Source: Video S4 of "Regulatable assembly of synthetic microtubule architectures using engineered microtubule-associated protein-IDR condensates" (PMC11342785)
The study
The authors build synthetic proteins that combine a microtubule-binding protein, TPPP, with unrelated disordered sequences that form condensates, and test in vitro and in mammalian cells how these affect microtubules.

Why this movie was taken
It tests an inducible version in living NIH3T3 mouse fibroblasts. The cells carry FRB-DDX4-PixD/PixE, designed to form droplets, and full-length TPPP fused to FKBP and tagBFP. Rapamycin (20 µM in the related figure) joins FRB to FKBP, and so TPPP to the droplet component. Three panels, left to right: FusionRed (red, the DDX4-PixD component), SiR-tubulin (green, live microtubule stain) and merge. The TPPP-tagBFP channel is not among the labelled panels. Widefield imaging, 60x oil objective, 37 °C. Scale bar 10 µm in the last frame. The clock on the merge panel ends at 14:45:00, read as h:min:s; the frame interval, the clock's start and its zero relative to rapamycin are not known. The file opens with a text card.

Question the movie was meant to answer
After rapamycin is added, do the distributions of the red component and of the microtubules change, and if so how, where and when?

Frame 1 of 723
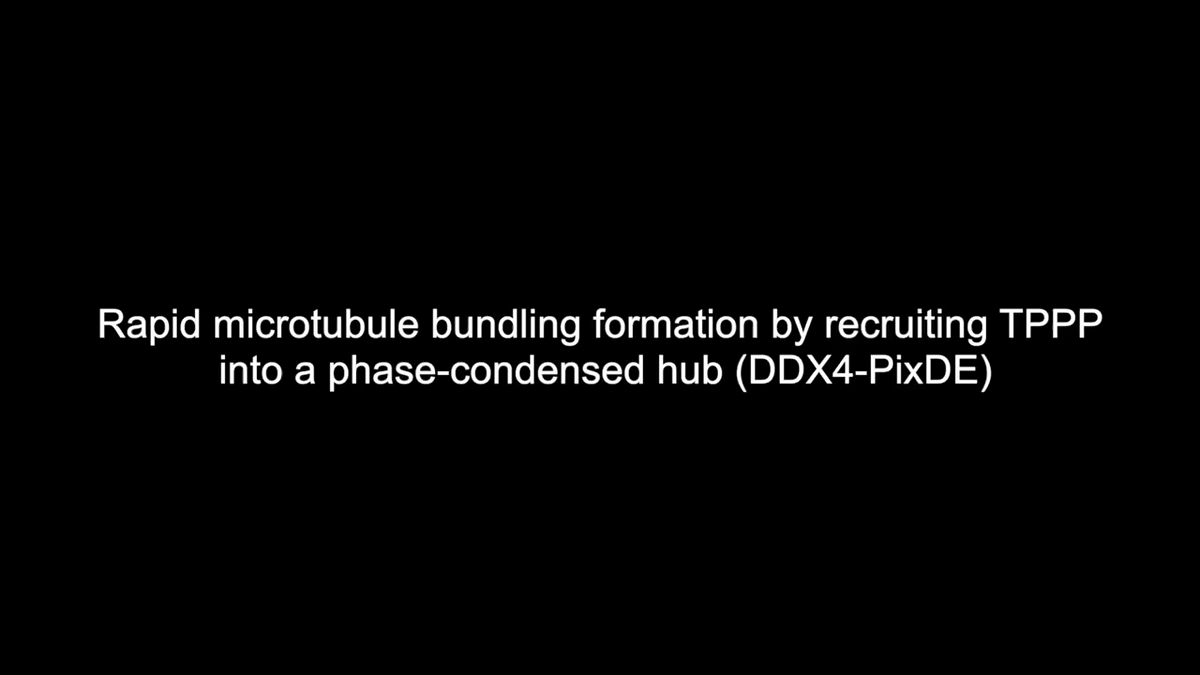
The system is the microtubule network of a living mouse fibroblast, carrying an engineered switch meant to change how its filaments are organised. In NIH3T3 cells, microtubules normally radiate from around the centrosome and Golgi toward the cell edge, growing and shrinking at their plus ends, and mostly run as separate filaments. TPPP is known from other work to bind microtubules, promote their assembly, and stabilise and bundle them. DDX4's disordered region forms condensates through many weak contacts; PixD and PixE, a cyanobacterial pair that assembles in the dark and separates in blue light, add multivalent crosslinks. Rapamycin should clamp FKBP on TPPP to FRB on the droplet scaffold, giving the scaffold many microtubule-binding arms.

The test is whether the scaffold, followed by FusionRed, then leaves its droplets or diffuse pool for microtubules, and whether SiR-tubulin shows filaments gathering into bundles. Droplets could instead stay intact and pull microtubules toward them. TPPP itself is not among the displayed channels, so its recruitment will have to be inferred.

No cell is visible yet: this frame is only a title card, and its "rapid microtubule bundling" is the authors' conclusion. The starting state of droplets and microtubules remains unknown.

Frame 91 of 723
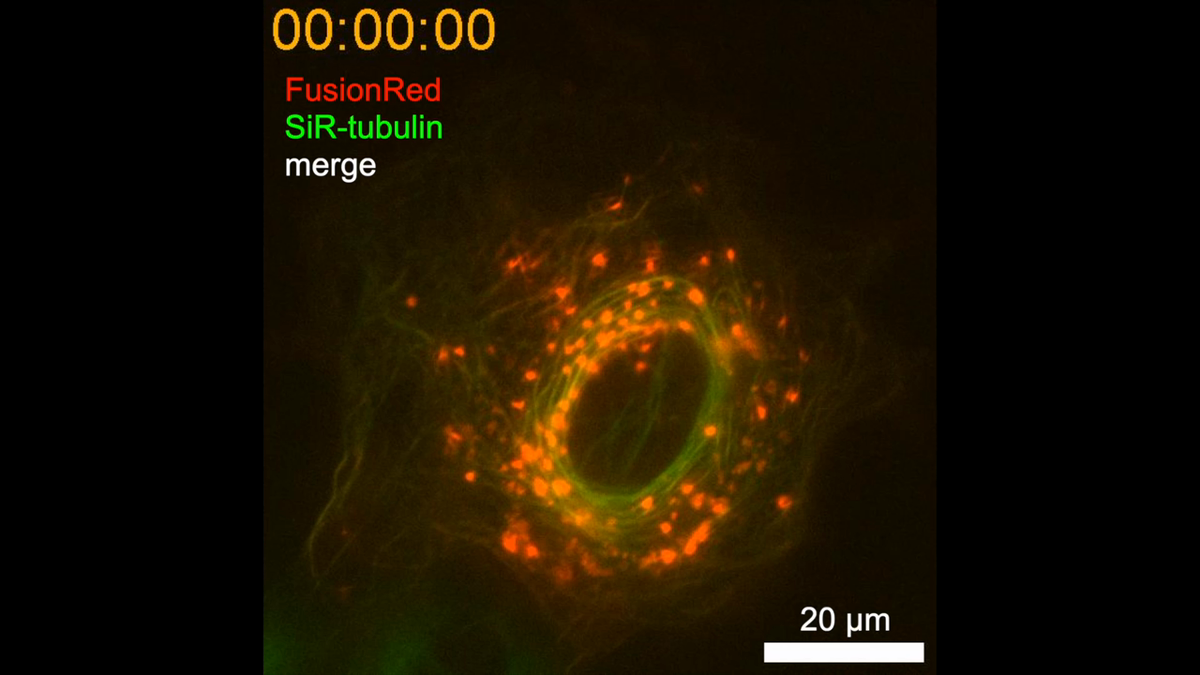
The fibroblast starts with its scaffold already condensed. At 00:00:00, FusionRed marks dozens of separate DDX4-PixD/PixE bodies, mostly about 1-2 µm across, in the cytoplasm. They crowd one side of a dark oval that is almost certainly the nucleus, although no DNA marker confirms it. Those close to it are fairly round, as liquid-like droplets would be, while many outer ones are irregular or elongated, perhaps clustered, moving or slightly out of focus.

The microtubules are not a simple radial array: SiR-tubulin shows curved filaments packed into a ring around the nucleus, with finer, wavy ones reaching the periphery. Free TPPP-FKBP may already be stabilising or gathering them, but rapamycin could also have begun acting, since the clock's zero is not tied to its addition. Many droplets lie among the ring's filaments, yet overlap in widefield does not prove binding. The later test is whether FusionRed leaves these compact bodies and spreads along microtubules.

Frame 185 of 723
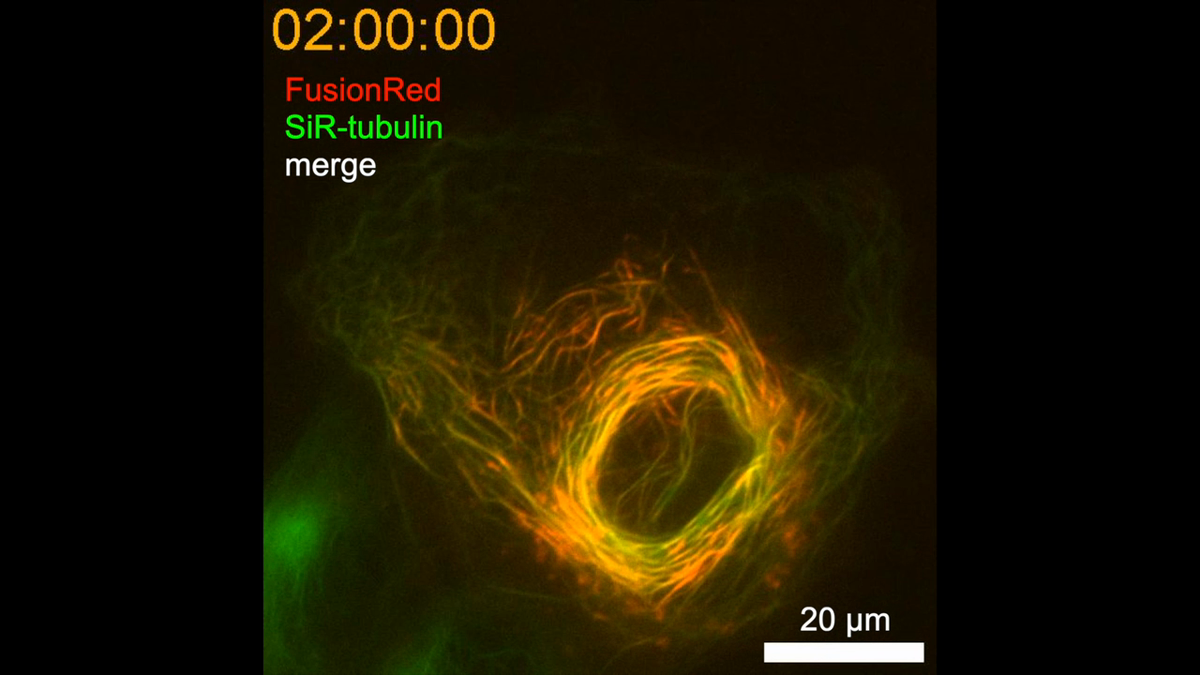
The scaffold leaves its droplets and moves onto the microtubules, as expected if rapamycin has joined it to TPPP. By 00:15:00, the round DDX4-PixD/PixE bodies have roughly halved in number, and FusionRed at many of the same sites is drawn out into wedges and short streaks along neighbouring filaments. By 01:00:00, most round bodies are gone, and FusionRed lines the perinuclear ring and many short rods further out. Scaffold therefore probably spreads from each droplet along the filaments touching it, as a wetting liquid would, though some dissolving and rebinding between the 15-minute readings remains possible. Blue light could dissolve droplets by separating PixD from PixE, but would not by itself put FusionRed on filaments.

By 02:00:00, the ring's strands are thicker and more distinct, and outer rods have given way to longer curved strands, probably as multivalent scaffold crosslinks neighbouring microtubules. The ring's SiR-tubulin signal is also about half brighter, part of a steady rise that dye loading could explain. The outermost tubulin mesh still carries little FusionRed. The ring has shifted and become angular, perhaps through bundle stiffness or cell movement. SiR-tubulin, a taxane-based dye, may add some stabilisation. The intact starting droplets suggest that rapamycin had acted little at 00:00:00, although faint FusionRed already lined some filaments.

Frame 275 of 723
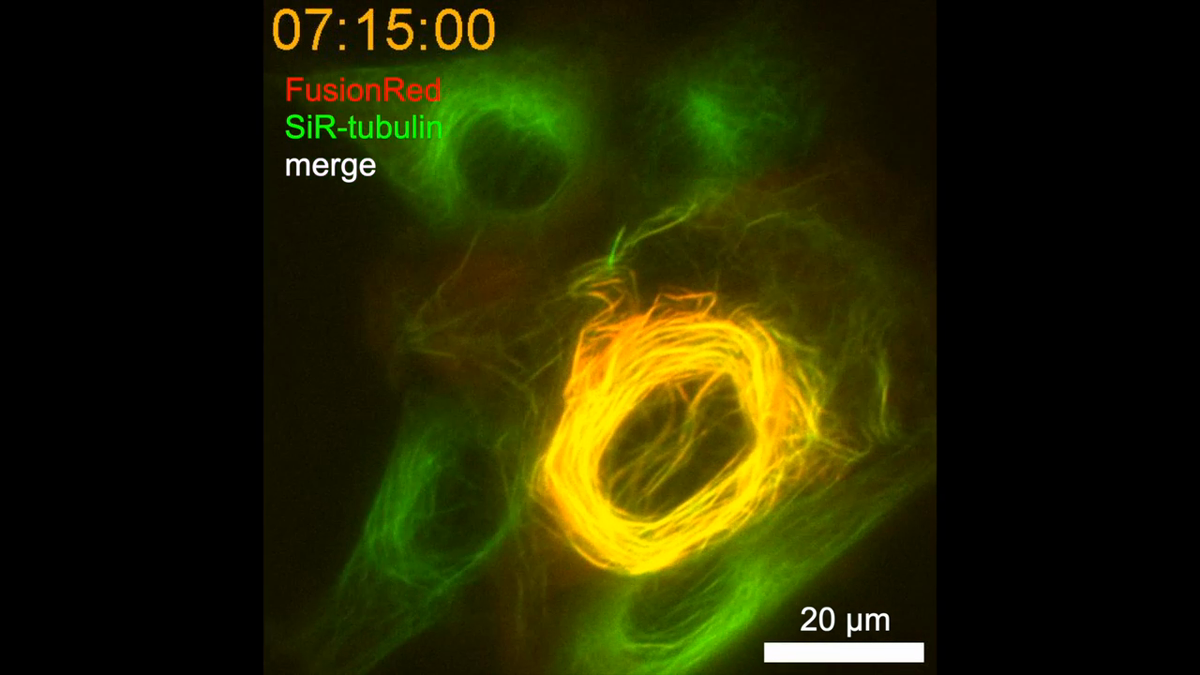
The fibroblast is gathering its scaffold-coated microtubules into one thick perinuclear ring. Between 02:00:00 and about 03:45:00, the side lobe draws in and its long strands become sharply kinked. These then fold against the ring and mostly merge with it by 07:15:00. The ring widens outward while its opening stays about the same size, and the remaining FusionRed clumps fade. Cell retraction, motors or actin flow probably push the bundles inward; the kinks suggest stiff bundles buckling, and multivalent DDX4-TPPP links could then hold them together. The far periphery keeps a sparse mesh with little FusionRed, so coating remains uneven.

Neighbouring cells moving into view lack obvious FusionRed and keep finer, less compact arrays, some also curving around the nucleus. In the same dish, this suggests that rapamycin and SiR-tubulin alone do not make such bundles, although the neighbours' TPPP levels are unknown. Their tubulin signal is bright too, so continued dye loading may contribute to the ring's brightening, which need not mean more polymer.

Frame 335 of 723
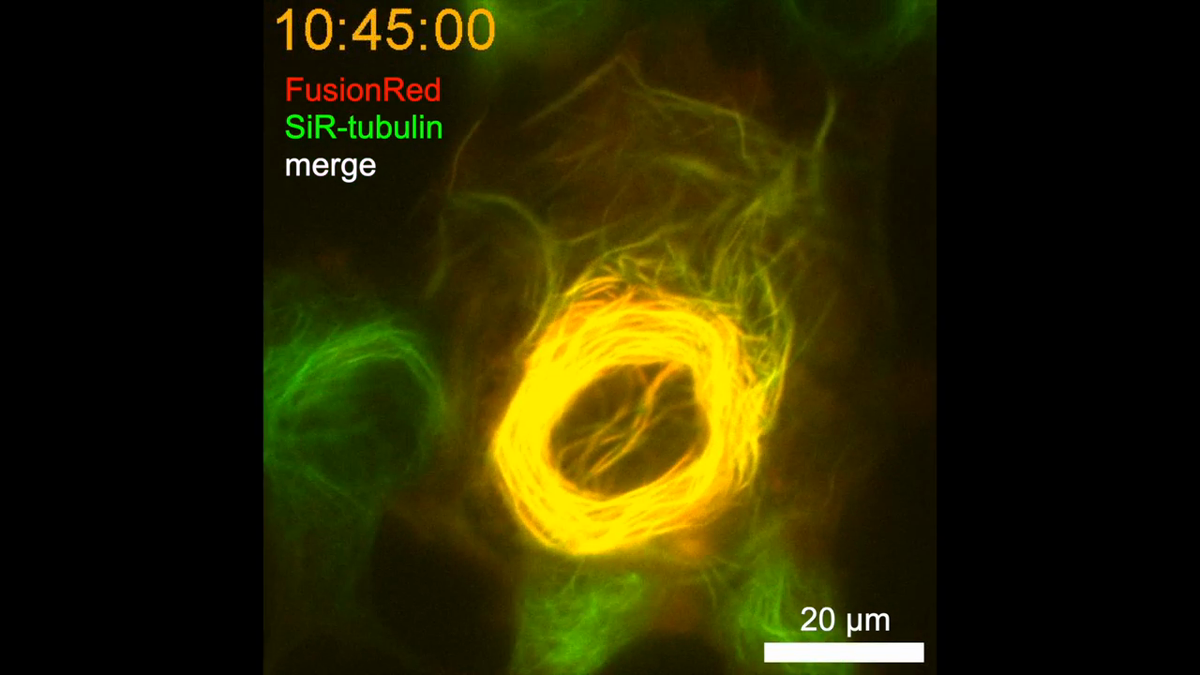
The perinuclear bundle is now holding rather than reorganising: the scaffold stays on the microtubules and no droplets re-form. The ring keeps its basic form for 3.5 hours while becoming denser and slightly rounder, and the kinked loops along its edge flatten into it by 10:45:00. Some strands crossing the opening, probably above or below the nucleus, remain recognisable for hours. Unmodified fibroblast microtubules often turn over within minutes, so this fits strong stabilisation by TPPP and crosslinking by DDX4, perhaps aided by SiR-tubulin. Near-saturated signal hides how much scaffold or polymer was added.

The cell is not frozen, however. From about 09:00:00, fine wavy strands reach further from one side of the ring, into a lobe with faint diffuse FusionRed, as a neighbour moves away. The cell is probably spreading there, by microtubule growth, sliding or both. These strands carry some FusionRed, unlike the neighbours' arrays, but far less than the ring; limited scaffold supply may explain their weaker bundling.

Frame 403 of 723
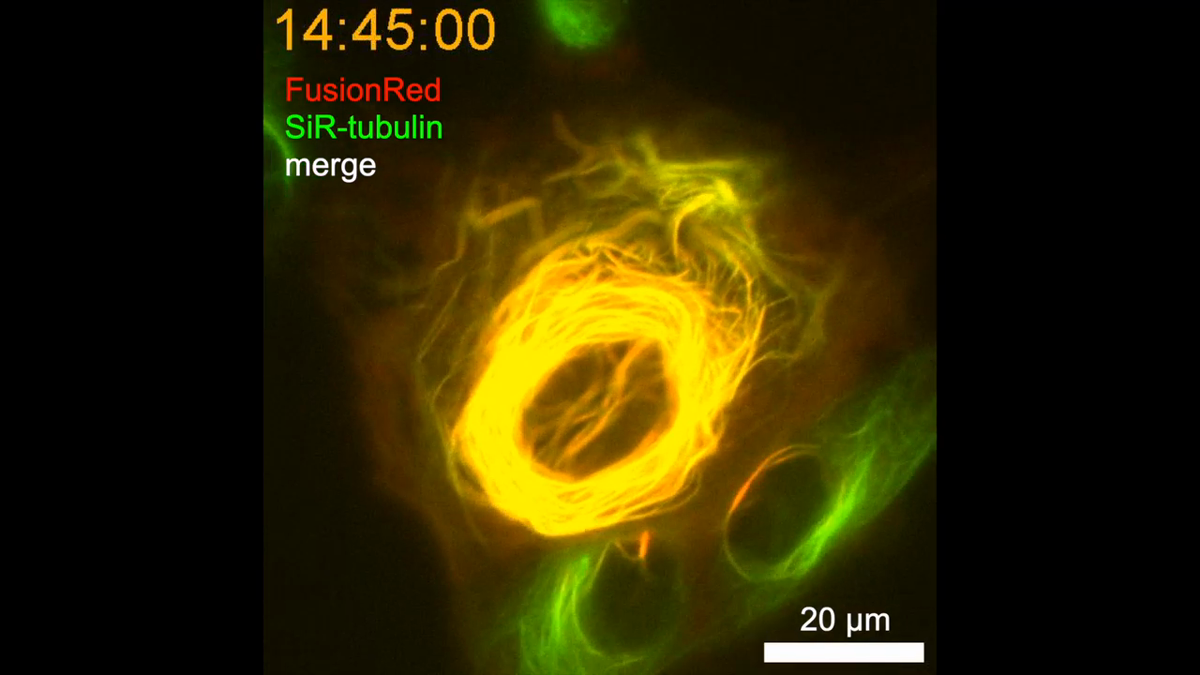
The fibroblast keeps its perinuclear bundle to the end of this sequence and begins drawing the outer microtubules into the same organisation. The ring drifts as a unit, its crossing strands still recognisable, and stays about 8 µm thick, so the cage itself is no longer growing much. The lobe that had been extending reverses in two steps. By 11:15:00 its strands have gathered into fewer, thicker ones, some meeting at a focus. The cell still sends out a narrow side protrusion with a long FusionRed-rich strand between about 13:00:00 and 14:00:00, but this then withdraws, and by 14:45:00 the lobe's strands are shorter, sharply kinked and richer in FusionRed. This resembles the earlier folding, but is incomplete. Scaffold binding probably lets these strands zip together while motors or actin flow pull them inward; the faint diffuse FusionRed around them suggests that the cell body has not simply collapsed with them.

Neighbours now carry some scaffold too. FusionRed-rich clumps and threads appear at the edges of two neighbours from about 11:00:00, and by 13:30:00 one has FusionRed on part of a thin arc around its nucleus, and another a short FusionRed-rich rod beside it. They may be low expressers, with too little scaffold to coat their remaining, finer microtubules. No round droplets return in the main cell.

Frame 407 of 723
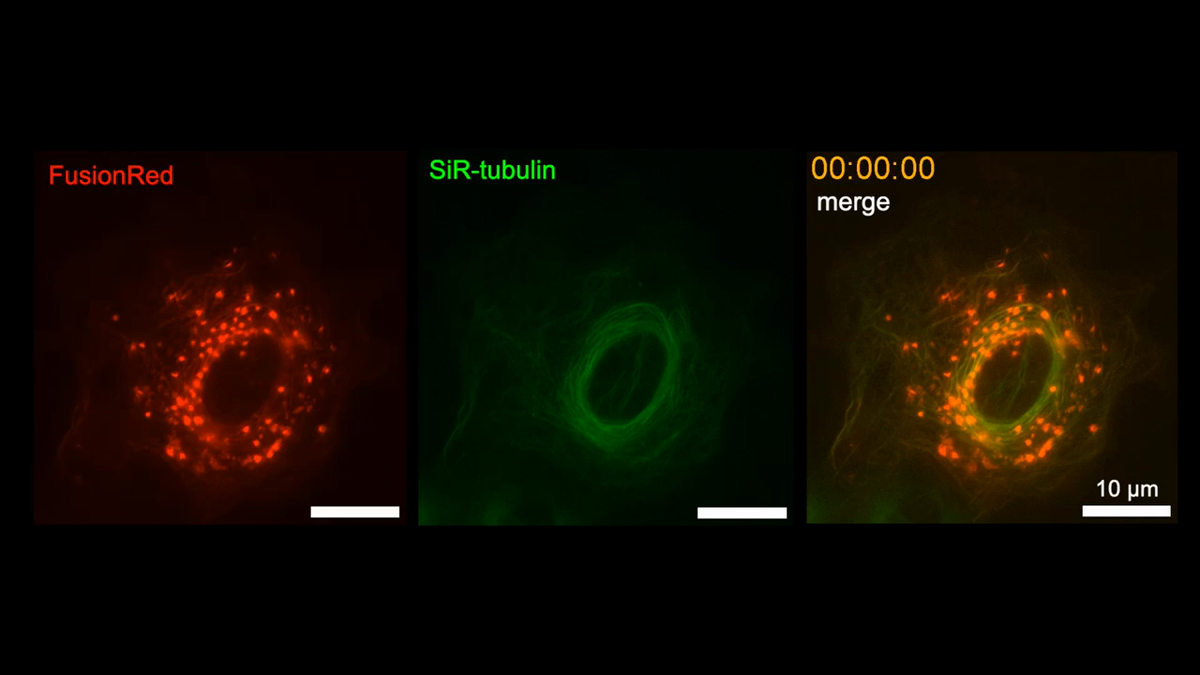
The cell has not reversed: the clock is back at 00:00:00, so the droplets are the same fibroblast's starting state, now with its channels separated.

At that point the scaffold and the microtubules are largely segregated. FusionRed is concentrated in DDX4-PixD/PixE bodies around the nucleus, while SiR-tubulin shows a ring of thin, separate strands with no matching bright spots. The droplets therefore do not detectably concentrate tubulin, as expected if the scaffold alone has little affinity for microtubules. A little scaffold is already on filaments, however: faint FusionRed threads follow some microtubules in the ring and outer cytoplasm, and are too strong for signal bleed-through from SiR-tubulin. Early recruitment could explain them, or weak binding before rapamycin acts.

The ring and the strands crossing its opening already exist, so TPPP recruitment probably reinforced and thickened a perinuclear cage rather than building one from nothing. Full-length TPPP expressed alone makes dense perinuclear microtubule bundles in other cells (PMC4542545), so free TPPP-FKBP may have started this one.

The same bar is labelled 10 µm here and 20 µm before. At 20 µm the ring's opening is about 23 by 15 µm, which suits a spread fibroblast nucleus; at 10 µm it would be implausibly small, so 20 µm is probably right.

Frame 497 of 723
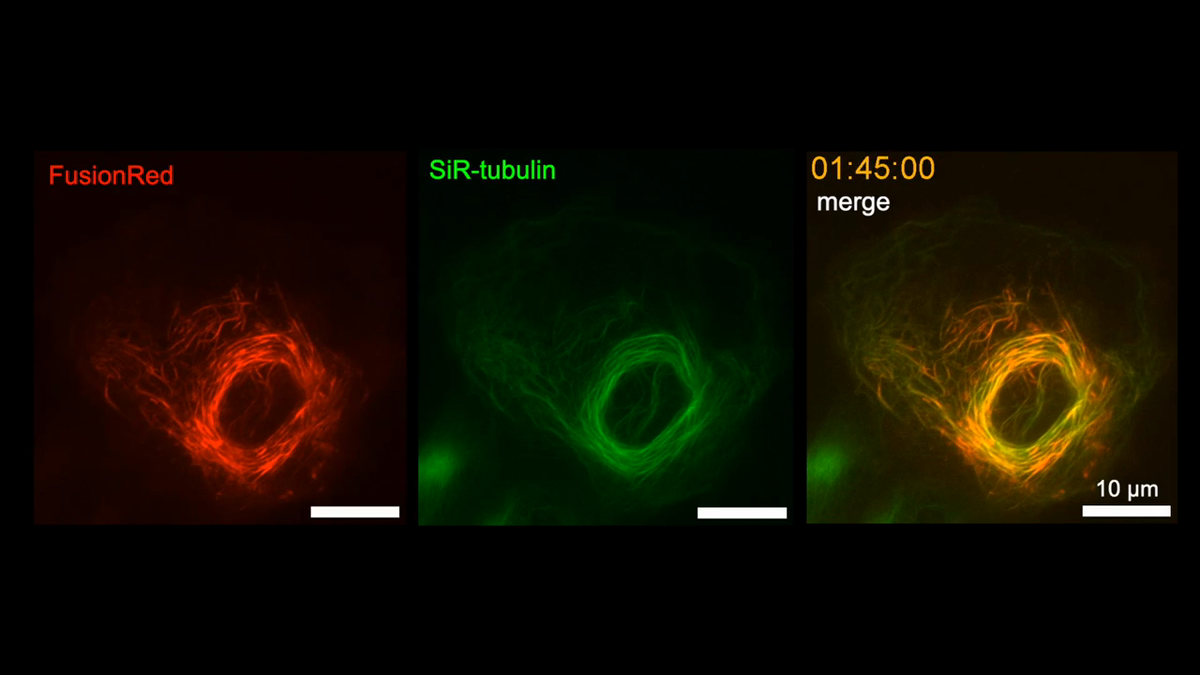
Scaffold recruitment comes first, and tightening of the microtubules follows. The paused clock only repeats the starting state. By 00:15:00, about half the round droplets have gone and many others are stretched into short streaks along the ring's filaments; by 00:45:00 only about a fifth remain, and FusionRed lines the ring and short outer rods. Total FusionRed stays almost constant over this time, so existing scaffold moves rather than new scaffold replacing it. The streaks lie where droplets were, as expected if scaffold drains along the filaments beside each droplet; some dissolving and rebinding is still possible.

At 00:45:00, the SiR-tubulin ring keeps its original arrangement, though about a quarter brighter. By 01:45:00 its strands are thicker and about half brighter than at the start, and the ring is angular, as expected if bound DDX4-TPPP slowly crosslinks filaments already in place; the smooth rise in brightness suggests that dye loading contributes.

The separate channels also show uneven coating. Outer rods are strong in FusionRed but weak in SiR-tubulin, so they are probably a few microtubules heavily loaded from the outer droplets. The strands crossing the nuclear opening and the mesh along the far cell edge show the reverse, perhaps because scaffold concentrates near its original droplets.

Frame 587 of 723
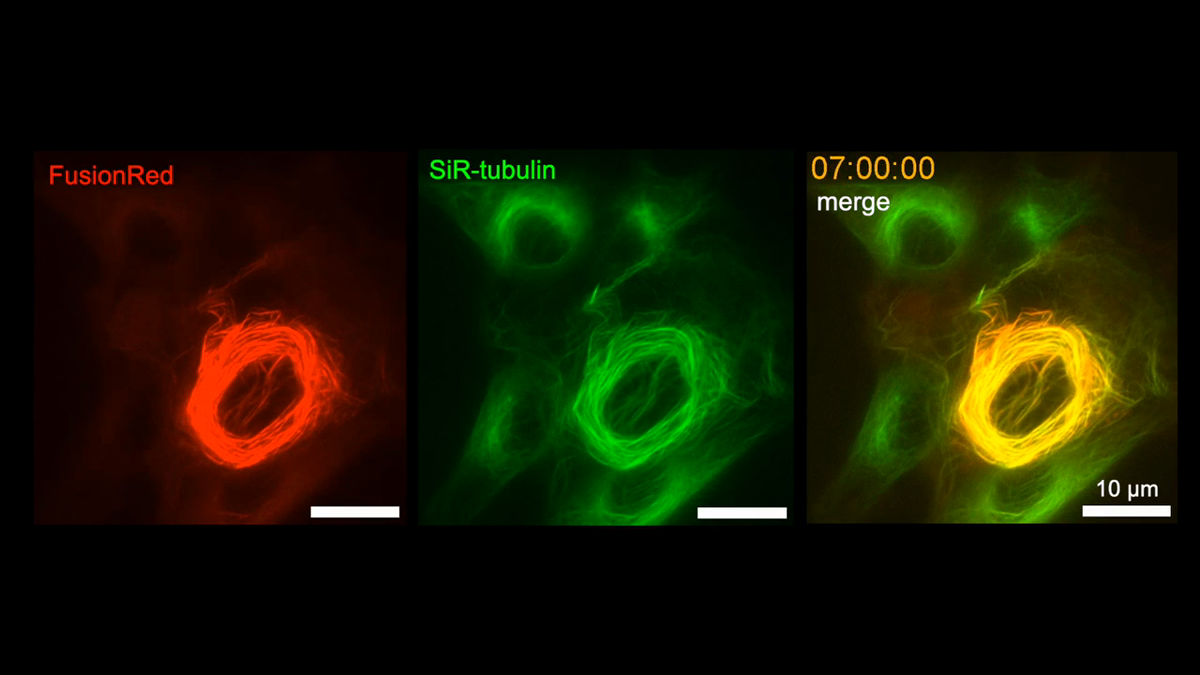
The fibroblast builds up its ring largely by adding outer bundles to the existing cage. From 02:30:00 to 04:15:00 the side lobe narrows and its scaffold-coated strands buckle into zigzags. By 06:00:00 most lie against the ring, whose outer margin stays relatively rich in FusionRed, as expected if the heavily coated outer strands became its outer layer. Actin-driven retraction or motors probably supply the pull, while DDX4-TPPP links hold what arrives. A neighbour moves in beside the lobe as it withdraws, so contact may contribute.

FusionRed in the ring rises along with SiR-tubulin. Dye loading cannot explain the FusionRed rise. The whole cell's FusionRed also grows by at least half, so gathering of strands cannot account for all of it; new synthesis probably adds scaffold that keeps binding. The strands crossing the opening, nearly bare at first, become coated over these hours too. By 07:00:00 one nearly straight, tubulin-rich strand runs from the periphery to a focus beside the ring, perhaps under tension along the retracted edge.

One neighbour has a tubulin ring around its nucleus with almost no FusionRed, so scaffold is not needed for the ring shape, only perhaps for its compaction.

